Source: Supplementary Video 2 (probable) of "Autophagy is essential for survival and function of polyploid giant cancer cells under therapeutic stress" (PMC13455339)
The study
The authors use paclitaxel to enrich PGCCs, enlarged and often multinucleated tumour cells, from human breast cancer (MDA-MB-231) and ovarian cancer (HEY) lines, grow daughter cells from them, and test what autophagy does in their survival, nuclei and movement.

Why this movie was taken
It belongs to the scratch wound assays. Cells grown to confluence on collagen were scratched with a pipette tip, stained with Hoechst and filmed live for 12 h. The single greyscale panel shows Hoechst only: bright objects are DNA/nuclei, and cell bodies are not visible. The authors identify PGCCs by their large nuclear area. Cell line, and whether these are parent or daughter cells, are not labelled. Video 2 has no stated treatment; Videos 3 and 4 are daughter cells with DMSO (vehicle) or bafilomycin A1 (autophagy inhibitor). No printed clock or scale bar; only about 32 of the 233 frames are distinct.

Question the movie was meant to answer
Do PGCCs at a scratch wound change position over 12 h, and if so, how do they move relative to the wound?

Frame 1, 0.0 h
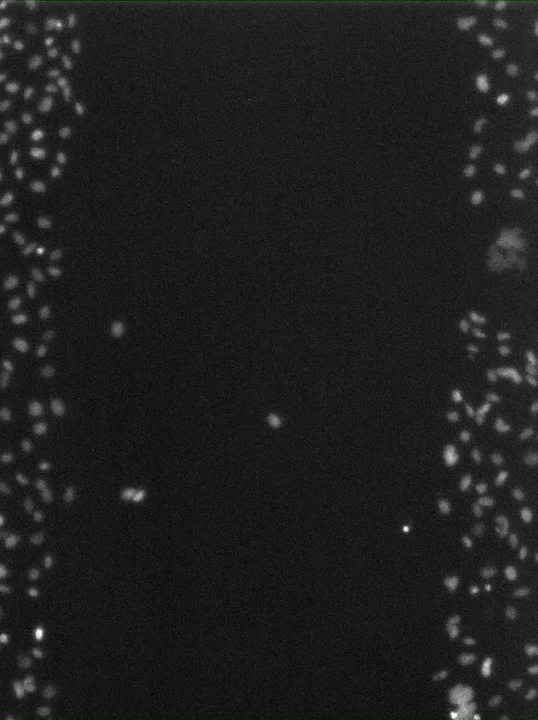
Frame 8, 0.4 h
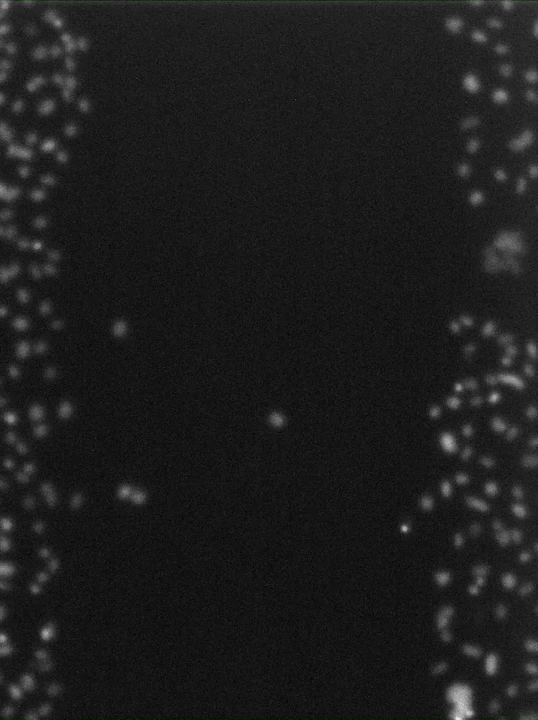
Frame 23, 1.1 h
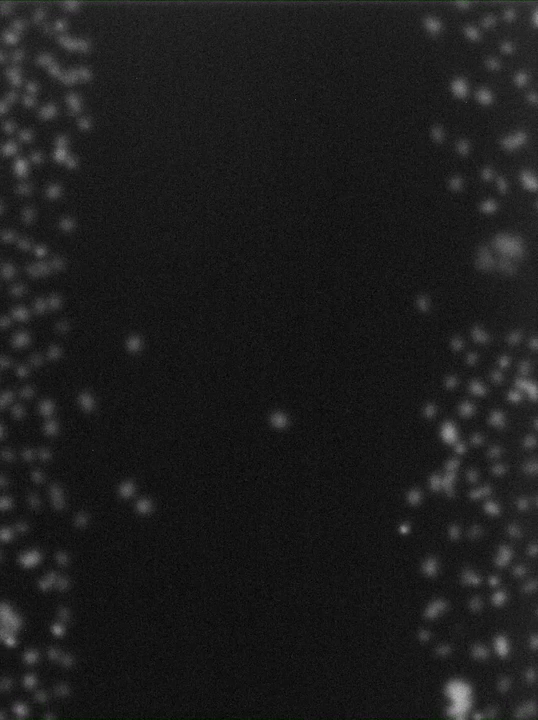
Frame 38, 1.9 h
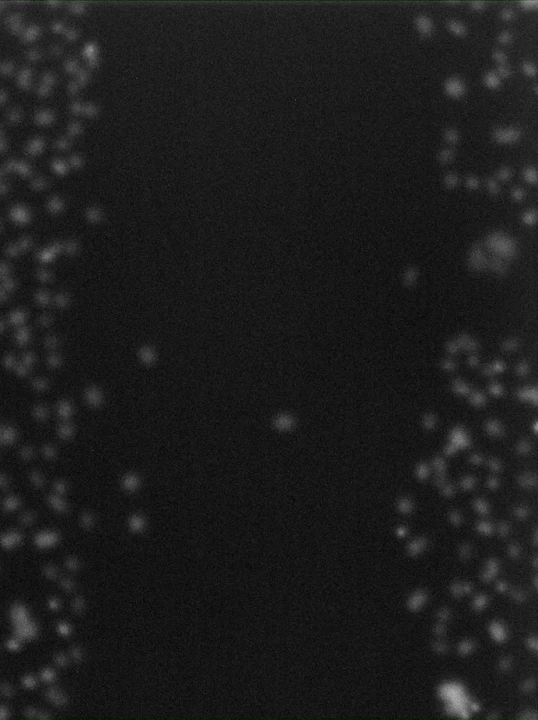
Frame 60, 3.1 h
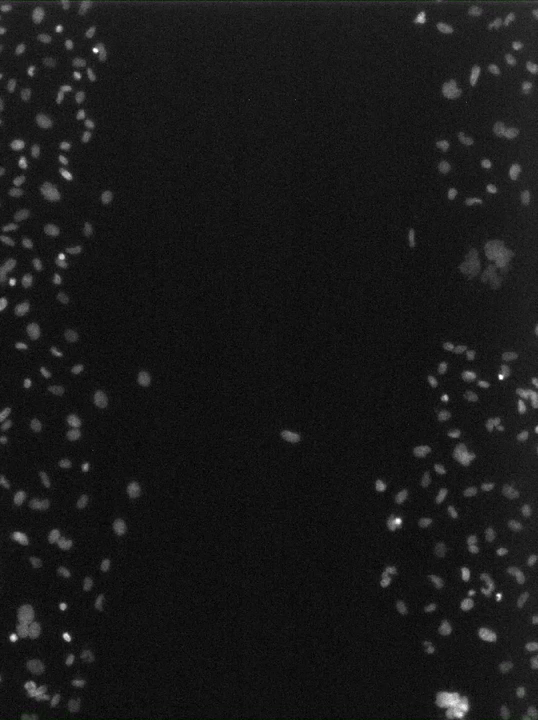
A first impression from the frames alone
The whole multilobed nuclear group rotates clockwise by more than a third of a revolution while the cell creeps, then stops. Seen: the lobes keep their arrangement while turning in the same sense across most intervals, about 130-140 degrees in all by my notes, fastest around 5.4-6.2 h and absent after about 11 h. Rotation continues while inward movement stalls (9-10 h), so the two are separable. Known: single nuclei can be rotated by actomyosin or microtubule motors in migrating cells. Inference: many nuclei or lobes are mechanically linked into one unit, perhaps around a shared centrosome cluster. Persistent one-way turning of such a large nuclear group is not mentioned in the background and could relate to polarity searching.

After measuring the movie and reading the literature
One giant cell's nuclear cluster turns together
In one giant tumour cell beside a scratch wound, a cluster of nuclear lobes turned clockwise by roughly 135 degrees over about ten hours as nearly one solid piece, then stopped, on a different schedule from the cell's creep towards the wound; two other giant cells measured did not do this clearly.

Whether the nuclei turn inside the cell or the whole cell turns cannot be tested here: only DNA is visible. What follows is one cell of three giant cells measured.

A scratch-wound movie, most likely the vehicle-treated daughter cells of Video 3 (inferred), contains a giant cell whose DNA forms a bright lobe, a second lobe and a smaller branched lobe. The first reader said the group turns clockwise and then stops. That is right. Registering each of 32 distinct time points on the next gave 136 degrees clockwise over 12 hours, 135 of them by 10.4 h, with one clearly backward step in 31. A known synthetic turn was recovered in size and sign. A cruder measure, the bearing of the bright lobe, gave 156 degrees, so the total is uncertain by about 20. The fastest stretch was 5.4-6.2 h, 29 degrees per hour, with pauses elsewhere.

The group behaves almost as a solid piece. Turned back by the measured angle, the lobes stay in place, apart from late narrowing of the gaps and a notch. From 3 h to 10.4 h, rotation raises image correlation from 0.59 to 0.91. Drift and tissue swirl are too small: about 4 px vertically and -1.4 degrees for neighbours. The first three hours are mostly out of focus.

Turning and advancing are separate. From 7.7 to 10 h the group turned 23 degrees without moving inward; from 10 to 12 h it moved 13 px inward and turned 5 degrees; stepwise correlation is 0.01. Polarity searching gets no support.

The other cells speak against a general rule. A trilobed giant cell in the same movie turned 26-56 degrees net, depending on the fit, with reversals. The bafilomycin ring shifted slightly anticlockwise but mainly deformed. Video 1 shows no evident turning by eye. Ordinary nuclei were not measured. No handedness, frequency or drug effect can be claimed.

The likeliest cause is rotation of the nuclear assembly within the cell, about 60%; whole-cell turning stands at about 30%. Whether the lobes are one nucleus or several, and whether centrosomes are shared, is untested.

The source text and Fig. 8 do not report or plot rotation; supplement captions do not either, though the supplementary PDFs were not opened. Rotation of single nuclei by dynein, braked by vimentin, is known from titles cited in PMC3972233; the primary report was unavailable. Ten searches returned no report in giant cancer cells. This is a well-measured new case of a known behaviour. Next: image membrane, envelope, tubulin and centrosomes, and score many giant and ordinary cells.

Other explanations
(1) Whole cell body turns on the collagen and carries its nuclei, about 30%: fits rigid turning in a clear gap; no neighbour counter-swirl, but the body is unseen, so not excluded. (2) One lobed nucleus rather than many, which would make rigidity trivial: about 50:50, compatible with either drive; dark gaps and unequal brightness favour several bodies, but Hoechst cannot show bridges. (3) Lobes sliding independently, about 5%: against it, the derotated montage and correlations 0.91-0.98; for it, late gap narrowing. (4) Stage drift, field rotation or tissue shear, under 2%: checks. (5) Focus artefact, under 5% for the total: about 100 deg in sharp frames. (6) An undirected angular walk that happened to run one way: not excluded across cells, since only 1 of 3 measured cells turned persistently. No handedness or function can be claimed.

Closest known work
Nearest opened: PMC3972233 (passages), nuclear motility in glioma cells; it states that the U87 nucleus does not rotate during oscillation and cites 'Dynein drives nuclear rotation during forward progression of motile fibroblasts' (Levy and Holzbaur 2008, PMC2819424, not in the open collection) and 'Dynein is a motor for nuclear rotation while vimentin IFs are a brake' (Gerashchenko 2009, title only). Same: nuclear rotation as a known behaviour. Different, and left as new: a large lobed assembly in a giant cancer cell turning as one near-rigid unit, decoupled from advance, in 1 cell. PMC6085392 (passages): PGCC stiffness and migratory persistence in MDA-MB-231; 'rotat' returned nothing. PMC9957731 (passages): long-term PGCC nuclear and spindle imaging; no rotation passage returned. PMC7348834 (passages): centrosome review; only a spindle-rotation reference returned. PMC6050267 (title and abstract opening only): stress fibres rotating as a wheel in keratocytes, a possible analogue.

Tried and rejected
First registration stuck at zero angle in several steps, replaced by a wider optimiser. Threshold segmentation dropped a lobe, replaced by a disc-based centroid. Second, trilobed PGCC in the main movie: summed steps +56 deg but direct first-last fit only +26 deg (halves +36 and -9), with reversals, so its net turn is 26-56 deg and not persistent. BafA1 ring: steps -33 deg over frames 90-233, direct fit -20 deg at correlation 0.70; 18 of 19 steps were anticlockwise, but the kymograph shows the lower gap moving anticlockwise and the upper gap the other way, so mainly deformation. Its left-lobe-only fit had inconsistent direct fits and was not used. Top-right small PGCC: tracking unreliable, discarded. Right-bottom cluster is cut by the frame edge, and the upper-left BafA1 PGCC leaves the field; neither measured. Ordinary single nuclei were not measured, so there is no baseline for how unusual this turn is. Bearing measure disagrees by 20 deg with registration.

